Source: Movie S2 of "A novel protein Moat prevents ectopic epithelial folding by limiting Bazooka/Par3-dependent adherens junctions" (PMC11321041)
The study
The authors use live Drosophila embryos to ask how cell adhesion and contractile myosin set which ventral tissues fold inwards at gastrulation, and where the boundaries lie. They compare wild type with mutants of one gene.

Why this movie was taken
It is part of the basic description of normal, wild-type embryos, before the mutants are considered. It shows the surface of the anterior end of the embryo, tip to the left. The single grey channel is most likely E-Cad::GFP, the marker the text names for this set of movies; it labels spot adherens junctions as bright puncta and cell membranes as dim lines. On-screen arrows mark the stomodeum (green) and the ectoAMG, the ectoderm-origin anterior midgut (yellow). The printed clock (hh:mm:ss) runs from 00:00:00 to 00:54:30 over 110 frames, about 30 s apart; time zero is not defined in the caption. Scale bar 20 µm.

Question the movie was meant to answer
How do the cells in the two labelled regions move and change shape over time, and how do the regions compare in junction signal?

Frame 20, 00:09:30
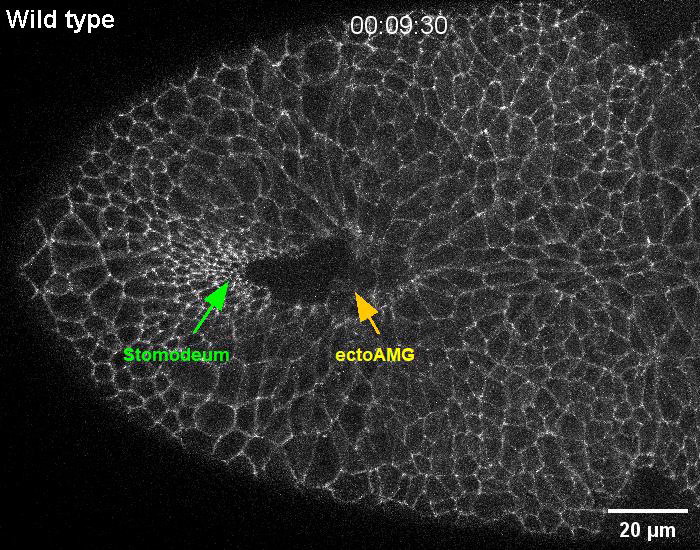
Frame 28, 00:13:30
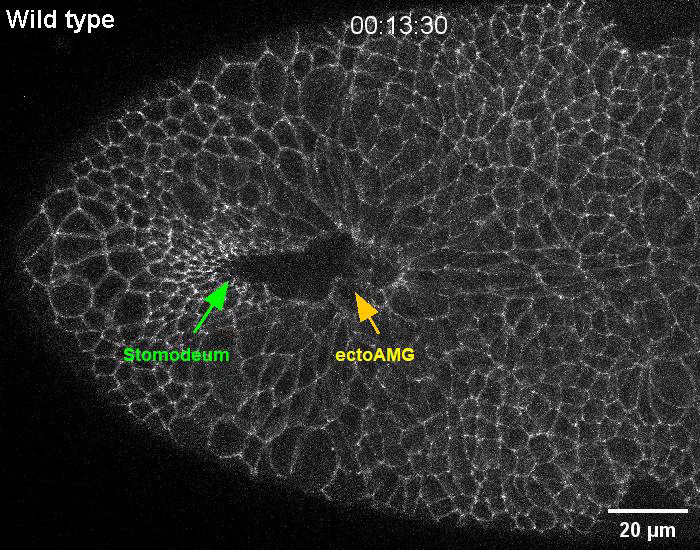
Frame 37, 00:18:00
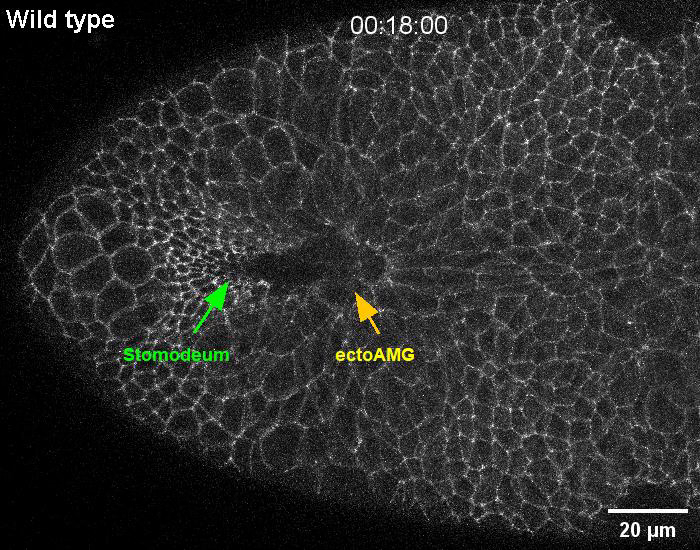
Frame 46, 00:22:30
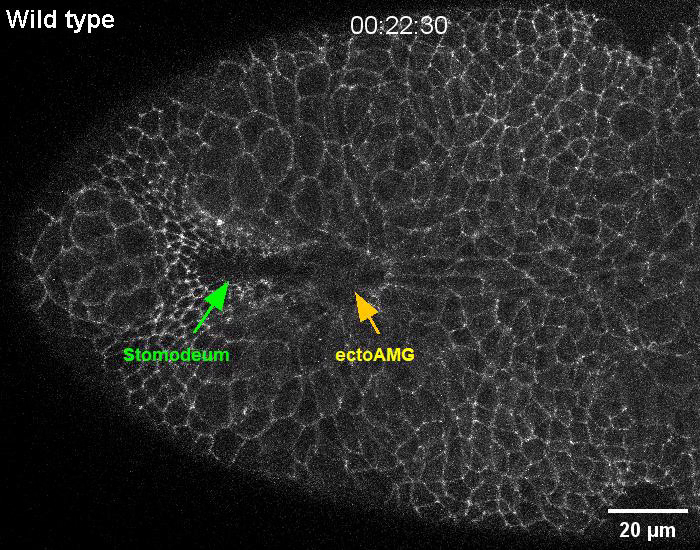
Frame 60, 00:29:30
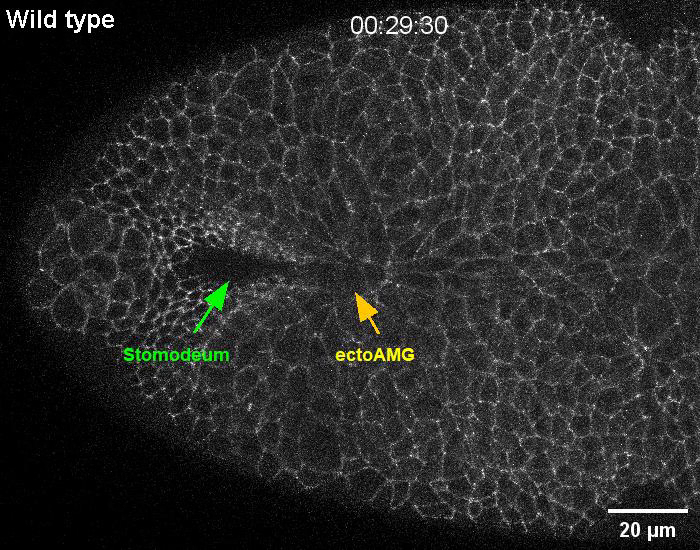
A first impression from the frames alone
The stomodeum relaxes before it folds: the fan recoils into an even mesh, the lip slips back, then a block of cells drops in about a minute. Seen: up to about 13:30 stomodeal apices are narrow and fan toward the pit. By about 18:00-21:30 they are small, more even polygons with clear outlines and the lip has retreated. Between 21:30 and 22:30 the central mesh leaves the imaged plane together while the flank cells keep their signal. Inference: early shape change could be passive stretch from the ectoAMG, and late folding a separate event such as a mechanical instability or synchronised contraction. Relaxation just before internalisation is not what one continuous, spreading fold predicts. Myosin and depth are not visible.

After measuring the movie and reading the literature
Fly mouth primordium loses fan, part disappears fast
In one fly embryo, the fan of narrow cells that will form the mouth lining became a more even mesh without a clear spring-back, and a patch about 12 micrometres long then left the imaged plane within about two minutes; whether it truly dropped suddenly, and what drove it, was not tested.

The stomodeum is the patch of ectoderm that folds in to line the mouth. The first reader said that its fan of narrow cells recoils into a mesh, the lip slips back, and a block of cells then drops. The tests that would settle this (depth, myosin, cutting the tissue, a second embryo) cannot be run on this movie. Everything below is one embryo and one event.

The fan does become a mesh, mostly between 18:00 and 20:00. Edge alignment falls from about 0.3 to 0.05 in a window moving with the tissue (fixed window). The fall is clear in one of two such windows, is within the spread found between places in the ectoderm, and was not resolved cell by cell.

There is no clear recoil. From frame 28 to 44, nine of ten tracked mesh points move posteriorly, towards the pit. However, between frames 18 and 36 four near-lip points drift 0.5-1.5 µm the other way, which gives the reader's slip a little support, although alignment was then unchanged and the field was also shifting. Meanwhile the ectoAMG pit closes and junctions brighten where it had been.

Joint loss from the plane is seen. Six of fifteen bins, spanning 12 µm, lose most of their excess signal from frame 43 to 47. Only three of the six fit a fast step well, and neighbouring anterior bins fade slowly, so the block has a fuzzy edge. The centre had been dimming relative to the flanks since about frame 18. A level patch sinking gradually through the section is therefore as likely as a real acceleration; the plateau at frames 36-42 before the fast fall is the main evidence for acceleration. Lower-flank and right-field signals are steady, but contrast in the upper field declines.

A possible contributor, not considered by the reader, lies just in front: the largest anterior cells grow from about 46 to 70 µm2, round, and later shrink. Mitotic domains are known to compress and fold neighbouring fly epithelium, and mitosis assists tracheal invagination. Here it is correlation only. The cells were not tracked or marked as mitotic, and most enlargement preceded the loss of the fan.

No other movie repeats the event: S1 is the same embryo, earlier; S5 ends too soon; the mutant folds differently in the frames viewed. The paper already reports a separate, later stomodeal invagination; I did not find the shape change or fast loss in the text read or Fig 1. Its 37 µm stacks could decide. At most this is a new case of a known kind, with its mechanism untested.

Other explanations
1. Gradual sinking across one optical section (35%, equal to the best reading). For: centre/flank ratio falls from f18; 3 of 6 block bins fit slow or undefined declines; a level patch would vanish together. Against: plateau f36-42, then a fast fall. Untestable without z.
2. Loss of ectoAMG pull, the reader's relaxation (18%). For: near-lip points drift anteriorly 0.5-1.5 µm over f18-36, and pit area collapses before and during fan loss. Against: alignment does not fall during that drift; when it does fall, mesh moves posteriorly.
3. Focus, roll or drift (7%). For: upper-field and tip contrast decline, field shifts up to 2.3 px per frame. Against: lower flank and right field are steady through f43-47, and only the midline patch goes.
4. Synchronised active contraction (5%). No myosin at this stage; areas too noisy.

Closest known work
Nearest: PMC12527948 (opened, passages): expanding mitotic-domain cells compress neighbours, which fold first; there, ectopic folds in cephalic-furrow mutants, tested by experiment. Left as new: only the description of the wild-type stomodeum's timing in one embryo; the link is my inference.
PMC11321041 (source, opened): separate later stomodeal event; not its kinetics in what I read.
PMC6707767 (opened, passages): cites Kondo & Hayashi 2013 that mitosis helps tracheal invagination and buckling; other tissue, mitosis in the placode. The 2013 paper was not opened.
PMC8896829 (opened, passages): bistable ventral furrow aided by ectodermal compression; relaxation there is induced by optogenetics.
PMC12478147 (abstract only): boundary-driven triangular hindgut keyhole.
PMC7054018 (searched inside, no match).

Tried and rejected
Watershed of mesh cells: fails its control by segmenting the empty pit. First tracker failed on a library argument, replaced in a check. Movie S1 as a second embryo: same embryo. Fixed-window alignment: repeated in a moving window. My first version said that more anterior bins wait until f57 and that the lip moved back at most 0.5 µm; both were too strong and are narrowed here. It also left out poor sigmoid fits and the loss of contrast in the upper field.

